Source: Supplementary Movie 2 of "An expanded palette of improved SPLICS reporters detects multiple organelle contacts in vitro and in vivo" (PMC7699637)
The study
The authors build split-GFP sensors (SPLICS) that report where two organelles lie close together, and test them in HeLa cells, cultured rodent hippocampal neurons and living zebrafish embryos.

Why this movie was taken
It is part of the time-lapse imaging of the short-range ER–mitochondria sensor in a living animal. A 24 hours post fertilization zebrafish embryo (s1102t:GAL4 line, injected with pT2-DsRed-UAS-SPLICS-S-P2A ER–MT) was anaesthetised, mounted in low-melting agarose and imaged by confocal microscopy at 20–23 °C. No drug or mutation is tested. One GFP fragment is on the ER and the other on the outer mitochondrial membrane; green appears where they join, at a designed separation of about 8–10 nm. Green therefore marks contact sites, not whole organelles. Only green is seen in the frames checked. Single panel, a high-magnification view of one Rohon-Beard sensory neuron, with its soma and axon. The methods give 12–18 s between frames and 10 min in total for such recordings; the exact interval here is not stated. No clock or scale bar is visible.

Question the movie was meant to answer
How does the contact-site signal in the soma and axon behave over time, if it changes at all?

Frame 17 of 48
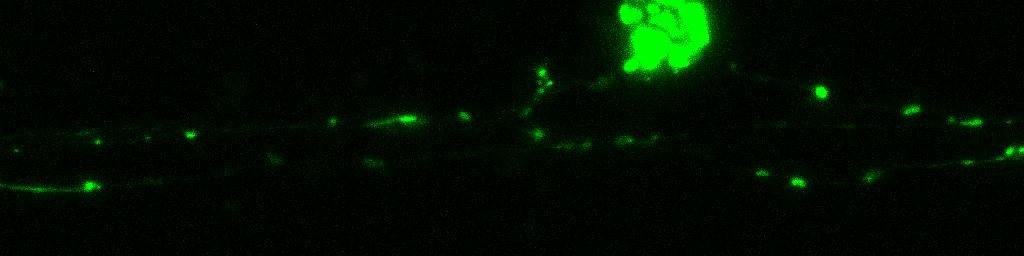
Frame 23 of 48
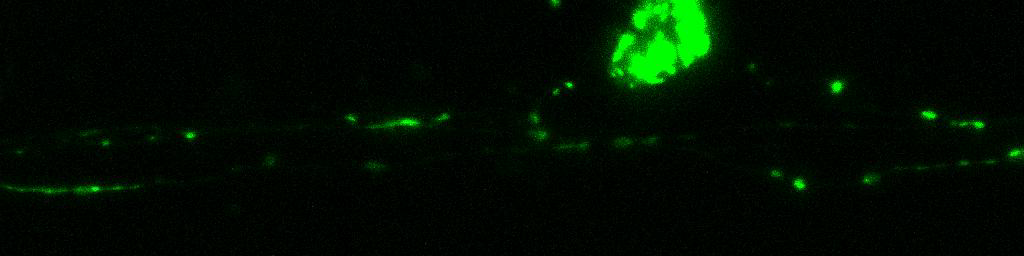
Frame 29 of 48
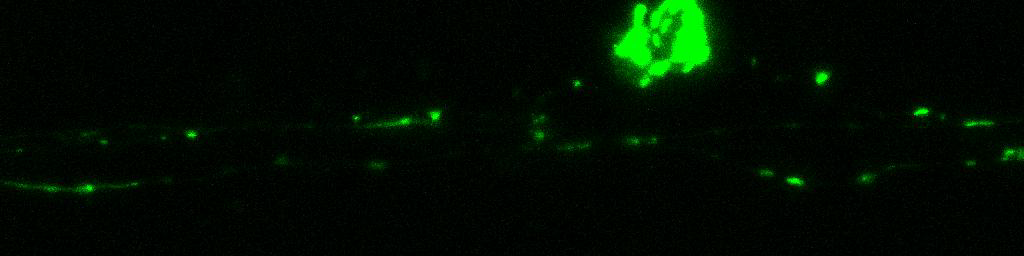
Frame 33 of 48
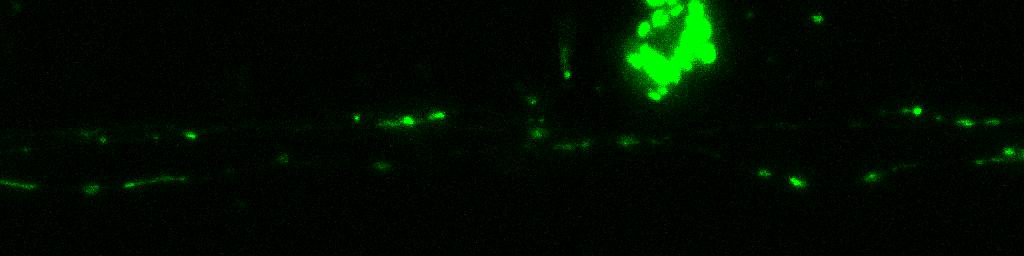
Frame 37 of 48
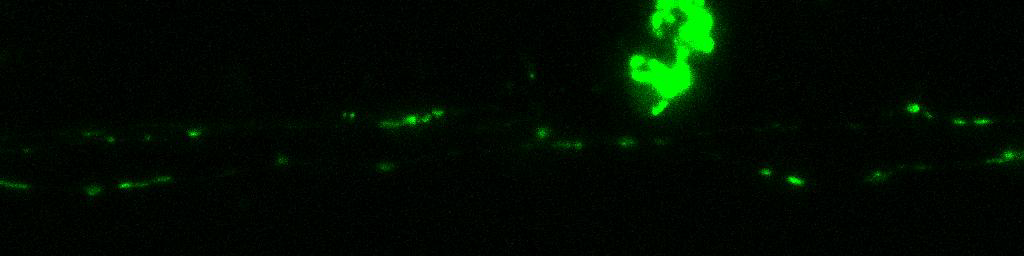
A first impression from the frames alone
Transport across the tract is one-way, although transport along it goes both ways. Contacts leave the tract almost at right angles at about six places, around frames 17-23, 30-35, 38-43 and 45-48. None is seen coming back, whereas contacts along the neurites move in both directions. A Rohon-Beard cell is known to make a single peripheral axon, so its own branches are unlikely to supply every site. Possible explanations are crossing axons with one microtubule polarity, fragments carried off by another cell, shedding of mitochondria with attached ER, or neurites pulled dorsally. The carriers stay compact, which favours discrete cargo over a stretching neurite.

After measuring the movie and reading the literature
Contact spots leave nerve fibres, heading dorsally
In one recording of one zebrafish touch neuron, nine small spots marking where mitochondria touch the ER left the nerve fibres (six followed moving dorsally frame by frame, one of them with its start unseen), none was seen to return, and neither their tracks nor their cause is visible.

The claim that these spots run one way along tracks cannot be tested here, because only the contact sensor is visible. The one independent recording, Movie 1 with four neurons, shows no such departure, though at lower magnification and over 32 frames. What follows holds for one field of one embryo.

The sensor lights up where ER touches a mitochondrion, so a moving spot most likely means a mitochondrion with ER attached. Most spots stay on the neurites and shuffle both ways. Some do leave sideways. I count ten events at six columns and drop an eleventh, weak one. Six are followed dorsally for four or more frames; five were measured at 12-17 px per frame, within 9 degrees of vertical, with no backward step. Four are brief streaks or jumps whose direction is inferred. In nine of ten the source spot is seen and then lost or reduced, so these are not objects passing in front. Drift and repeated frames are excluded.

Much narrows the claim. Spots leave the tract or its stems; they do not cross it. Dim spots at the left edge move ventrally, though none is seen to join the tract. Six of six in one direction has p=0.03, but including those two edge tracks gives p=0.29, and the events were chosen after looking. None leaves before frame 17. In the same period the soma signal breaks up and its saturated area falls from 4752 to 2995 px, then partly recovers, with the soma cut by the frame edge.

The ordinary explanation, about 40%, is transport into side neurites. RB peripheral axons form at right angles to central axons, and a quarter of neurons briefly make several neurites. The 'single peripheral axon' argument is weakened by the sister recording, where DsRed shows several cells and fine dorsal processes. Outward microtubules give common polarity but do not forbid returns. Late onset, dorsal direction and absence in Movie 1 count against it. Those fit damage with removal of fragments (30%) or neurite retraction (15%).

The source paper reports only that contacts are dynamic; its kymographs run along the axon and its supplementary figures are not of zebrafish. The nearest paper, PMC5988678, shows the same contacts in RB axons; left as new is their sideways exit over time. The construct carries DsRed, so a red channel of this movie, if recorded, would settle most of it.

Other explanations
1. Stress or light damage, fragments shed and carried off by another cell: about 30%. FOR: late onset; stem spots on both sides of the soma lost; soma saturated area falls from 4752 px (frame 1) to 2995 (frame 43) as the signal splits; absent in Movie 1. AGAINST: area partly recovers (3476 at frame 46, 3197 at 48), the soma is cut by the upper border, so area may fall by movement; most tract spots stay. No carrier cell visible.
2. Retraction or pulling of thin neurites holding the spots: about 15%. FOR: left stem hooks in frames 9-16 before A leaves; transient neurites retract. AGAINST: spots stay round, and neighbouring tract spots do not move along.
3. Ordinary two-way traffic that looks one-way in a small sample: about 12%. FOR: 6 v 2 with the left-edge tracks is p=0.29. AGAINST: none of those reaches the tract.
4. Drift, splice or an object merely projected over the tract: under 5%. AGAINST: checks.

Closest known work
Nearest: PMC5988678 (opened in passages), same sensor in RB neurons at 24 hpf, contacts in soma and axons and at branch points. Left as new: contact spots seen leaving at right angles over time; passages read give no time course.
PMC3121664 (opened in passages): orthogonal peripheral axons, several transient neurites. Differs: no organelles.
PMC5397401 (opened in passages): microtubule polarity in RB axons, 18-26 hpf. Differs: comets, not mitochondria.
PMC6579510 (opened in passages): single mitochondria in RB axons at 3 dpf, both directions. Differs: older, no exit from a tract.
PMC9596160 (opened in passages): RB branch initiation and retraction. Differs: no mitochondria in the passages read.
Searches on shed mitochondria, phagocytosis and RB death gave no matching title; limited to titles and abstracts, so absence is weak evidence.

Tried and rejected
Drift, repeated frames, bleaching: rejected. Ten-of-ten direction test: withdrawn, since single-frame streaks have no measured direction. Weak frame-37 spot: dropped. Static stain marking paths: not found except a small excess at D that overlaps a haze. Ventral return at x~310: near noise. Automated tracker on Movies 1, 3, 4: swamped by false links, replaced by kymographs. Absolute speed: no scale bar, so px/frame only.

